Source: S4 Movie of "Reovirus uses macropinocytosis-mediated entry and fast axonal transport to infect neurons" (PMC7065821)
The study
The authors use cultured primary rat neurons, fluorescently labelled reovirus and small-molecule inhibitors to study how reovirus enters neurons and moves within them.

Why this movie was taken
It is part of the tests of which uptake route the virus uses. Cortical neurons from embryonic rats (no inhibitor mentioned) were incubated at 37°C for 30 min with reovirus strain T3SA+ labelled with Alexa Fluor 488 (green) and fluorescent 10 kDa dextran (Alexa Fluor 647, shown red), a marker of fluid taken up by macropinocytosis. They were then washed and imaged live at once. Both channels were recorded simultaneously by confocal microscopy in a single optical section; overlapping green and red appears yellow. Cell outlines are not labelled. Yellow circles are drawn by the authors to follow selected puncta. One panel; the printed clock runs from 0.0 to 59.3 s over 115 frames (about 0.5 s apart). Scale bar 5 µm.

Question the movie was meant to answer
How do the virus puncta and the dextran puncta behave over one minute, and what is the relation, if any, between their positions and movements?

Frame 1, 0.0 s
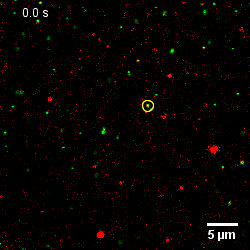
Cortical neurons continually internalise membrane and extracellular fluid, and reovirus exploits such uptake. T3SA+ is a non-enveloped particle about 85 nm across. From other work, it binds sialic acid and protein receptors, is delivered to late endosomes, and needs low-pH-dependent cathepsins there to strip its outer capsid before the core reaches the cytosol (PMC8942271). Endosomes can also be carried along microtubules by dynein and kinesins, which matters in cells with long processes. Dextran has no receptor role here and reports swallowed fluid, though neurons also take up dextran by bulk endocytosis at synapses (PMC4950031), so it does not mark macropinosomes alone. If virus enters by macropinocytosis, the two cargoes should share compartments and travel together. Chance overlap should come apart as the compartments move.

After 30 minutes of uptake, the neurons hold the two cargoes largely apart. Most virus puncta lack detectable dextran, and the two largest dextran bodies, probably macropinosomes or later fluid-filled endosomes, show no virus. A minority of puncta carry both signals, including the circled one, where they overlap but are slightly offset. That could mean one shared endosome, or two neighbours closer than the microscope can separate. The scattered single-pixel dextran specks are probably stray photons or detector noise, not endosomes. Without cell outlines, some virus may still be surface-bound, and one still frame cannot show which puncta are moving.

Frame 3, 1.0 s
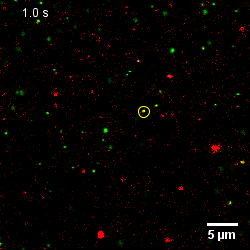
The neurons are already carrying the circled virus punctum with its dextran signal: it travels about 1 µm in one second, in a roughly consistent direction, and dextran stays with it throughout. That speed fits motor-driven endosome transport along microtubules, and moving together makes a single shared endosome more likely than the chance neighbours I allowed for earlier, although one second is a short test.

Sharing is still not the rule. A virus punctum beside the circled one appears to move the opposite way, which suggests the two ride separate carriers. Two smaller dextran bodies without detectable virus also shift, one by about 2 µm, so fluid-filled endosomes are transported without visible virus too. The two large dextran bodies and many virus puncta barely move; they could be anchored, waiting for motors or, for virus, still at the surface. The brightest virus cluster nearby loses its small dextran overlap, so that contact was probably transient or noise.

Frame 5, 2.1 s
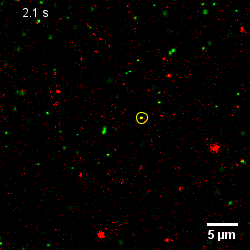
The neurons keep carrying the circled virus and its dextran together, about another micrometre in 1.1 s, with the first half-second step roughly twice the second. The signals stay overlapped through the slowdown, which strengthens the single-endosome reading. Slowing may mean motors detaching, competing or meeting an obstacle, and tilting out of the optical section could also shorten the apparent path.

A second virus punctum, below the brightest cluster, also moves about 1.3 µm and shows some dextran overlap by the end, possibly another shared carrier, though detector noise could mimic that. The virus beside the circled punctum keeps moving the opposite way; its dextran overlap flickers, so its contents remain unclear.

Two modest dextran bodies without detectable virus each shift about 0.6–0.7 µm, while the largest two stay put. The brightest virus cluster elongates as a small punctum comes alongside; this could be docking, fusion or crossing paths, which this resolution cannot separate.

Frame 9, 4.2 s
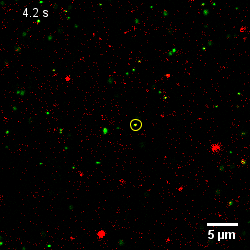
The neurons resume transport of the circled carrier after a brief stall: virus and dextran move about 0.6 µm, pause for roughly half a second, then continue in the same direction, staying together. This run-and-pause pattern suggests motors that stall or detach and re-engage on the same track, and it further supports one shared endosome.

The neighbouring virus moves about 1.2 µm the opposite way and now shows dextran overlap in successive frames, so the flickering contents I noted earlier look more like a second shared carrier. The punctum below the brightest cluster instead loses its overlap, then runs about 2 µm to the site of a dimmer virus punctum, weakening my suggestion that it shared dextran.

A dextran body without detectable virus travels about 2.5 µm, slowing toward the end, so virus is not needed for transport. Two close virus puncta separate, probably on different carriers. The brightest cluster becomes compact, which could be fusion or mere overlap; the largest dextran bodies stay put.

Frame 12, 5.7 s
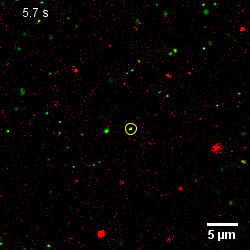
The neurons move the circled virus and its dextran about another 1 µm in the same direction, in two steps of about 0.5 µm followed by a much shorter one. The two signals slow down together, as expected if one endosome carries both and its motors drive or stall the whole carrier.

Movement remains just as strong without visible sharing. A dextran body without detectable virus travels about 1.8 µm, its half-second steps shrinking from roughly 0.9 to 0.3 µm. Elsewhere an elongated virus punctum resolves into two about 1 µm apart; either one carrier divided or two overlapping ones parted. In a close pair with patchy dextran overlap, one punctum jumps over 1 µm away in the last half-second while its partner shifts little, so these were probably separate carriers.

The brightest cluster briefly shows two parts before rounding up again, so the compact form noted earlier was more likely overlap than fusion. The largest dextran bodies stay put.

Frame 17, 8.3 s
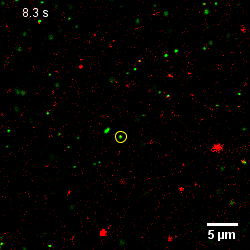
The neurons now carry the circled endosome in a creep followed by a burst: it covers only about 1 µm in the first 2 s, then about 1.2 µm in the last half-second, still in the same general direction. Dextran stays with the virus through both phases, so this remains strong evidence for one shared carrier. The burst is probably motors re-engaging or an obstacle giving way.

The neurons also move cargo separately. The virus punctum that left its close partner runs on for about 6 µm in 2.6 s, a sustained speed above 2 µm/s that fits motors; it dims briefly without stopping, probably by dipping out of the optical section, and shows no lasting dextran. A dextran body without detectable virus dithers, then moves more than 1 µm in the last second. In another close virus pair, one punctum jumps away late, so the two probably ride different carriers.

Several virus puncta overlap dextran while barely moving; that fits sharing, but stationary neighbours could look the same. The brightest virus cluster elongates again, further weakening fusion.

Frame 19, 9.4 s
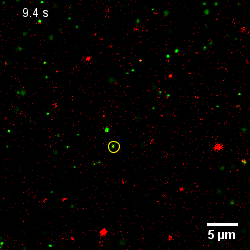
The neurons extend the circled endosome's burst: virus and dextran travel about 1.3 µm in the first half-second, then about 0.6 µm in the next, still in the same general direction. Both signals share the fast and slow steps, as one motor-driven carrier would.

Other cargo keeps its own pace. A dextran body without detectable virus advances steadily at about 0.9 µm per half-second, and another slows from about 1 to 0.4 µm per step, so slowing is not coordinated across carriers. A virus punctum without clear dextran runs roughly opposite to the circled one, about 1.5 then 0.4 µm.

Farther off, the virus punctum that left its partner earlier keeps running, about 2 µm per half-second. It passes a still virus and a small dextran body that both stay put, so that closeness was a passing encounter, and its long, nearly unbroken run implies one carrier held by motors on one track. The brightest cluster rounds up again, and the largest dextran bodies barely move.

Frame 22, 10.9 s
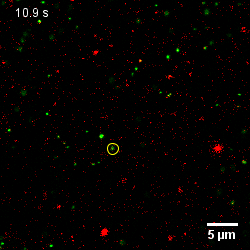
The neurons now stall the circled endosome after its burst: it wobbles by only 0.2-0.3 µm per step for about 0.4 µm net, as if its motors were detached or opposed. Virus and dextran both dim, and dextran is harder to detect, so these frames test co-transport only weakly. Slight tilting out of the optical section could explain the dimming.

Transport shifts to other carriers. The brightest virus cluster, nearly still at first, travels about 1.3 µm, so it is neither anchored nor stuck; its dextran overlap is patchy. Another virus punctum runs about 1.1 then 1.7 µm towards a slower one. By the end two puncta lie side by side with dextran overlap, which could be docking or a passing encounter.

A dextran body without detectable virus takes two steps of about 0.9 µm, then halts; another slows from about 1 to 0.2 µm per step. One small virus-dextran punctum stays overlapped without moving, consistent with a parked shared carrier. The largest dextran bodies barely move.

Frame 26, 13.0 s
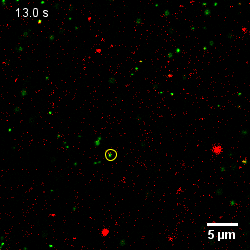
The neurons restart the circled endosome: virus and dextran move about 0.5 µm, then 0.4 µm, then slow almost to a halt, about 1 µm in all. Dextran, faint at the stall, is again detectable against the virus, sometimes offset within it. That favours tilting out of the optical section over loss of dextran, and restores support for one shared carrier.

The brightest virus cluster travels about 1.2 µm roughly parallel to it, pausing midway, without consistent dextran. Nearby puncta hardly move, so this is not cell drift; the two may ride neighbouring tracks in one process. The cluster ends as two dimmer parts about 0.7 µm apart, further evidence against fusion.

A dextran body without detectable virus covers about 1.7 µm, fastest at first. Elsewhere, the two puncta that met side by side part again: the incoming virus runs past and continues, dimmer and without clear dextran, in the direction opposite to the circled carrier. The one left behind creeps about 0.4 µm and keeps intermittent dextran. That meeting was therefore passage, not docking or fusion, and the dextran belonged to the stayer. The small virus-dextran punctum stays overlapped and parked. The largest dextran bodies barely move.

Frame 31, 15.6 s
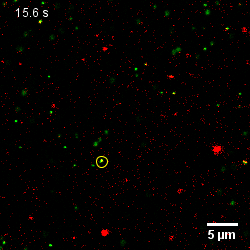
The neurons move the circled endosome with virus and dextran still together: it creeps about 0.2 µm in 1.6 s, then takes steps of about 0.5 and 0.9 µm. Dextran overlap is clearest in this burst, when chance neighbours should part. It ends where a dim virus punctum had been, now unresolved from it; this could be docking or passing.

Other carriers strengthen the case for sharing. Another virus-dextran punctum appears far back along the circled carrier's general heading and runs roughly 2.5 µm in 1 s with its signals together, and a smaller one moves about 0.9 µm, also overlapped. Co-transport is therefore not peculiar to the circled punctum.

The brightest virus cluster comes apart: one part moves away, ending about 2.5 µm from the other, so these were probably separate carriers, though division is possible. A dextran body without detectable virus covers about 3.5 µm in runs and pauses. The virus that passed the shared carrier runs on about 4 µm, dim and without clear dextran, still opposite to the circled one, so the neurons drive cargo both ways in this region. The largest dextran bodies barely move.

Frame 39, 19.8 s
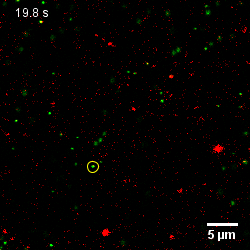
The neurons stall the circled endosome again and then restart it: it creeps only about 0.4 µm in 2.6 s, then covers roughly 1 µm in the next second before slowing, still in the same general direction. Dextran overlap persists through stall and run, weaker at the end, so one shared carrier remains the best reading. As it leaves, a separate dim virus punctum lies about 1.5 µm behind it, which makes the contact I noted earlier more likely a passing encounter than lasting docking.

The shared carrier that had first moved opposite to the circled one now reverses, runs about 2 µm back within 1.6 s and parks near a nearly stationary virus; its dextran is patchy but recurs after it stops. Such a reversal suggests opposing motors on one endosome. The virus-dextran carrier that appeared most recently runs a further 1.8 µm in its first second, then parks short of another still virus, its dextran weaker there. In another virus pair, one punctum moves about 1.3 µm past its neighbour, so they probably ride separately.

A dextran body without detectable virus waits, then moves nearly 1 µm late. The parts of the brightest cluster barely shift, and the largest dextran bodies stay put.

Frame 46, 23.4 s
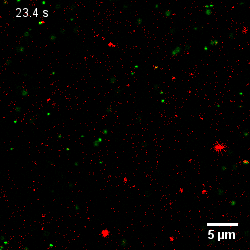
The neurons first drive the circled endosome onward, about 1.2 µm then 0.75 µm in successive half-seconds, with virus and dextran still overlapping. It then becomes too faint to follow, probably by leaving the optical section, so its fate is unknown; disappearance alone is not evidence of uncoating.

Another small virus-dextran punctum takes over as evidence for sharing. Both signals creep together for about 3 s, then jump nearly 1 µm together in the last half-second. By contrast, a long-overlapped, nearly stationary pair now shows virus and dextran side by side, so these could be neighbours, or opposite ends of one compartment.

In a close virus pair, one punctum probably darts about 1.3 µm away and comes back, as opposing motors could produce, without consistent dextran; its partner moves about 1.5 µm. A dextran body without detectable virus appears to run about 6 µm in 2 s, though it is lost briefly midway, then pauses. The largest dextran bodies stay put.

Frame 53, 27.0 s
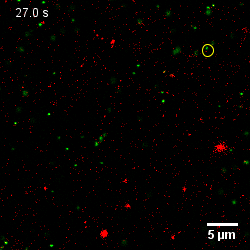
The neurons now bring the small virus-dextran carrier up to a larger, nearly still dextran body without visible virus. Virus and dextran travel together for about 1.8 µm in the first second, slow, linger beside that body for over a second, then step back about 0.6 µm, still together. The run and reversal strengthen shared packaging. The encounter could be tethering or a blocked track; neither fusion nor content transfer is shown.

The newly circled carrier is not the one lost earlier: it is the shared punctum that had parked near two still viruses while the first was still in view. It passes one of these and moves about 1 µm onto the second, and dextran is clear on the merged spot at about 25 s. From 26.0 s a dim virus emerges on the far side, while the second virus stays, now with almost no dextran. The neurons therefore probably carried the shared cargo past it after a pause of about 1.5 s, with the dextran leaving as the carrier left; the dimness suggests it dipped out of the optical section.

Fluid-filled carriers still travel without visible virus: one dextran body probably runs about 12 µm, passing a parked dextran body, at a speed implying sustained motor transport. The side-by-side pair separates slightly further, favouring neighbours over one compartment. The largest dextran bodies stay put.

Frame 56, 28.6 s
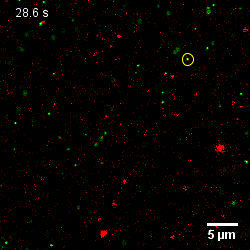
The neurons carry the shared endosome on, away from the still virus it had paused beside, which stays in place. It was faint at 27.0 s and brightens as it goes, travelling about 0.85, then 0.5, then 0.3 µm; dextran starts beside its virus, then overlaps it through the slowdown. The virus left behind has little dextran now, so the fluid signal went with the moving virus, as one shared endosome would require. The circle rests on the still virus until 28.1 s and then marks the moving carrier, so its late jump is not a real displacement.

The small virus-dextran carrier backs off about 1.2 µm from the still dextran body, then runs about 1.6 µm towards it in the last half-second, signals together. Such a reversal probably reflects opposing motors on one endosome, and argues against lasting docking or a simple blocked track.

Two dextran bodies without detectable virus each move over 2 µm in opposite directions; one then halts. A third accelerates to about 0.75 µm per half-second. The largest bodies stay put.

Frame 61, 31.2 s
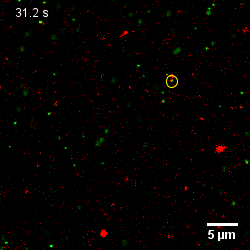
The neurons keep transporting the circled virus without a real pause, about 4.3 µm in 2.6 s, in half-second steps between roughly 0.4 and 1.2 µm. Such a sustained run at about 1.6 µm/s fits microtubule motors. Its dextran overlaps or sits against it for the first second, becomes hard to detect, then cannot be told from the still dextran body it passes. The virus continues beyond that body, so this is probably passage without lasting fusion, and the later overlap is not evidence of shared packaging.

The small virus-dextran carrier returns to the same body and stays beside it, signals overlapping, shifting only about 0.3 µm. My earlier argument against docking now looks too strong: it may be tethered there after all.

Fluid-filled endosomes also meet each other. A small dextran body runs about 2.7 µm in 1.6 s and reaches another that has largely stopped; fusion is possible but unproven. The largest dextran bodies stay put.

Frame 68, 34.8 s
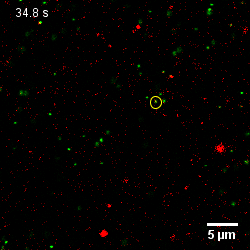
The neurons creep the circled virus forward by only about 0.9 µm in 2.1 s, then drive it at roughly 0.7, 1.4 and 1.3 µm per half-second, as if its motors had re-engaged. Its dextran is distinguishable again once it clears the still dextran body, and overlaps it through the burst. This restores the shared-endosome reading I withheld while the two were unresolved. The carrier passes two nearly still virus puncta that remain behind, so its brief brightening there was probably crossing.

A second virus-dextran punctum enters by the same stretch the circled carrier first came along and runs about 2.5 µm in the last 1.5 s with signals together, so the neurons probably reuse one process or track for shared cargo. The small shared carrier instead drifts about 0.7 µm away from the still dextran body, so any tether was loose or temporary.

Separate transport continues: a virus punctum without consistent dextran travels about 3 µm towards the circled one's path, then backs up slightly. The two fluid-filled endosomes that met at 31.2 s part again: one runs on about 4 µm in 1.6 s, and the other follows more slowly for about 2.3 µm, so they passed without lasting fusion. The largest dextran bodies stay put.

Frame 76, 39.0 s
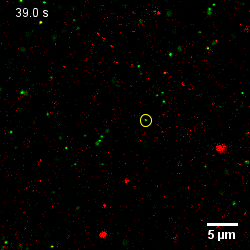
The neurons carry the circled endosome in a decelerating run and then park it: it covers about 2.5 µm in the first 1.6 s, takes two steps of 0.3-0.5 µm, and hardly moves after 37.4 s. Dextran stays with the virus through the run and into the stop, supporting one shared carrier. It becomes undetectable only in the last frame, too brief to show loss of dextran.

The next virus-dextran carrier pauses for about 1.5 s, then runs nearly 3 µm in 2.1 s, reaching the same two still viruses beside which the circled one had lingered. Its signals move together at the start, and dextran weakens later. Two shared carriers taking this stretch in turn suggests a common track.

The previously still dextran body now creeps, then moves about 2.3 µm away, while the small virus-dextran carrier stays behind with its signals overlapping. The body was therefore paused rather than permanently anchored, and its long contact with that carrier ended without visible fusion.

Another dextran body probably travels about 4 µm in runs and pauses, leaving a nearby virus in place. A virus punctum without clear dextran moves about 2 µm, then stops near two still ones. The largest dextran bodies stay put.

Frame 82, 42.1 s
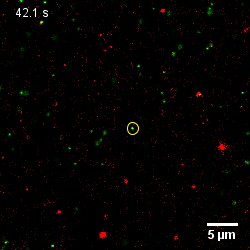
The neurons restart the circled endosome: it creeps about 0.7 µm in 1.6 s, then takes half-second steps of roughly 0.5, 0.7 and 0.7 µm in its earlier general direction. Dextran reappears intermittently, sometimes offset, and is clear at 41.6 s. Its recent absence was therefore probably weak signal rather than lost fluid, which supports one shared carrier.

A dextran body without its own visible virus runs about 7 µm, passing a dim virus near 41.1 s. Their signals briefly meet, but the virus stays behind, showing what chance overlap looks like.

The virus that had stopped near two still ones now probably travels about 3 µm past them, opposite to the circled one. It dims, with dextran nearby late on, so sharing is uncertain.

The dextran body that had left the small virus-dextran carrier travels about 3 µm further and shows a little virus overlap at the end. This could be faint cargo or a crossing particle. The small carrier stays parked, signals still overlapping, and the largest dextran bodies barely move.

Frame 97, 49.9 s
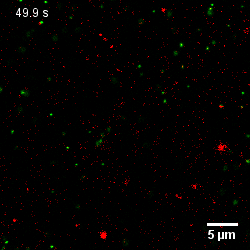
The neurons carry the circled endosome another 11 µm or so in 7.8 s. Its circle disappears after 43.2 s, but the virus-dextran punctum can be followed on: it is faint at 44.7-46.3 s, bright with both signals at 47.3 and 48.9 s, then dim. It passes a still virus punctum that stays behind. It retraces the path of the first circled carrier to within about 0.3 µm, dims in the same stretch where that one dimmed while stalled, and fades where that one was lost. Fading tied to place, not to the cargo, points to a process that tilts out of the optical section, and makes uncoating or dextran loss unnecessary to explain either disappearance.

The next shared carrier, after resting against the two still viruses, leaves them behind and runs about 6 µm, dim midway, in the stretch where the circled one also dimmed. The small parked carrier keeps both signals, then shifts about 1 µm by 48.9 s.

The dextran body with a little virus overlap moves about 2.4 µm by 45.8 s with that overlap intact, favouring faint cargo over a crossing particle. It later reaches a separate dim virus, so its final overlap is ambiguous.

Another dextran body travels about 7 µm without visible virus; the largest stay put.

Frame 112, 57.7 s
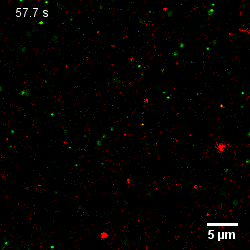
The neurons drive the next shared carrier, the one that left the two still viruses, over about 11 µm in 7.8 s. It creeps about 0.7 µm in the first second, averages roughly 2 µm/s to 52.5 s, then alternates slower and faster stretches. Dextran stays with the virus in most frames, although it passes a virus pair that stays behind, so one motor-driven endosome is far likelier than chance overlap. It follows the circled carrier's earlier route closely and slows to a stop within about 1 µm of where that one had parked, as if the track carries a local obstacle or stopping place there.

That pair also shows how false sharing can arise. Dextran overlaps its upper virus at 56.2 s, but by 57.7 s a dextran body without visible virus lies about 3 µm away, probably having passed through.

A separate virus, still at first, runs about 3.8 µm between 52.5 and 54.1 s, then approaches the dextran body now resting with a dim virus and can no longer be distinguished. Docking, passage or focus loss could explain this. That resting pair keeps both signals; the largest dextran bodies stay put.

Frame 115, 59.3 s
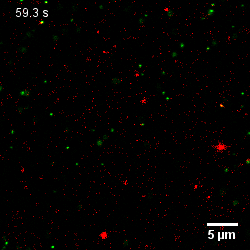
The neurons end the minute with dextran transport and virus-dextran sharing still only partly linked. A dextran body without visible virus travels about 2.7 µm, in half-second steps of roughly 0.7-1 µm. It passes beside one nearly still virus and ends close to a second, leaving the first behind, so proximity alone does not show sharing. A dim virus without clear dextran moves about 1.2 µm, then only 0.3-0.4 µm per step.

Three puncta with both signals remain nearly parked, among them the carrier that has just stopped. In one, dextran weakens and looks offset by the end, within the fluctuation seen earlier, so this is no evidence of sorting. Dextran signal has also faded over the minute, even in the largest bodies, which stay put, so its absence late on counts for less.

Over the whole minute, repeated joint runs, stalls and restarts make shared endosomes likely for a minority of virus puncta, while many move or rest apart. Three shared carriers took one common route in the same direction. Macropinocytosis could supply those endosomes, but separately internalised cargo could also have met there within 30 minutes, and dextran enters neurons by other fluid uptake too; co-transport cannot identify the entry route.

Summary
Cultured neurons internalise fluid and particles into endosomes. From other work, motors move neuronal endosomes along microtubules, with fast runs averaging near 1.9 µm/s (PMC6385319), and reovirus needs endosomal proteases to uncoat (PMC8942271). At 0.0 s, after 30 minutes of uptake, virus and dextran lie mostly apart, with a minority of puncta carrying both. The first circled punctum travels about 13 µm by 19.8 s in bursts, creeps and stalls, keeping largely one direction and usually detectable dextran, until it fades after about 22 s. A second shared carrier enters near 14.6 s, pauses beside two still viruses, leaves them behind by 28 s, runs at about 1.6 µm/s to 31.2 s, parks from about 37.4 to 39 s, and then retraces the first one's path to about 50 s. A third enters near 33 s, pauses at the same two viruses, and covers about 11 µm between 49.9 and 57.7 s before stopping. Meanwhile, dextran bodies without visible virus and virus puncta without clear dextran also run, sometimes oppositely. The two largest dextran bodies barely move. No fusion, uncoating or release into the cytosol is demonstrated.

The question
The movie answers partly. Virus and dextran puncta each include parked and mobile members, with runs, pauses and reversals. A minority of virus puncta move with dextran: the signals run, stall and restart together at 0.0–2.1, 13.0–19.8, 33.8–42.1 and 49.9–57.7 s, making shared endosomes the best reading. When the second carrier left the still virus near 26–28 s, the dextran went with it. Roughly two-thirds of the virus puncta that can be followed for 20 s or more show dextran in no more than a tenth of frames, and dextran often moves without visible virus. Passing overlaps that separate, as at 41.1 and 56.2–57.7 s, show that still-frame overlap is insufficient. Weak, noisy dextran that fades over the minute and one optical section make the shared fraction uncertain. Without an inhibitor or the entry event itself, co-transport cannot show that virus entered by macropinocytosis: cargoes may have met later, and neurons also take up dextran by bulk endocytosis (PMC4950031).

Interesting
1. Three shared carriers follow one route in the same direction, later paths lying within about 0.2–0.35 µm of earlier ones. Two pause at the same still viruses and stop within about 1 µm of the same site, and carriers dim in the same stretches. One process with a common microtubule track and local obstacles would explain this, with dimming where it tilts out of the section. I am fairly sure of the shared route and unsure whether it is an axon or dendrite, or leads to the cell body. Labelling microtubules, cell outlines and an axonal marker would test this.

2. A small virus-dextran carrier returned to a dextran body and lingered beside it, roughly 27.0–34.8 s, before the body left around 39.0 s without visible fusion. This could be tethering, a transient contact or chance crowding. I am moderately sure of the prolonged proximity and unsure of any interaction. Super-resolution imaging with membrane labels and a content-mixing assay would distinguish these.

3. Some virus runs without clear dextran. It could use another uptake route, have been sorted away from fluid, or carry too little dextran to detect. The movement is fairly secure; dextran's absence is not. Brighter dextran, earlier imaging, and tracking with clathrin or macropinocytosis inhibitors, plus removal of surface virus, would separate these.

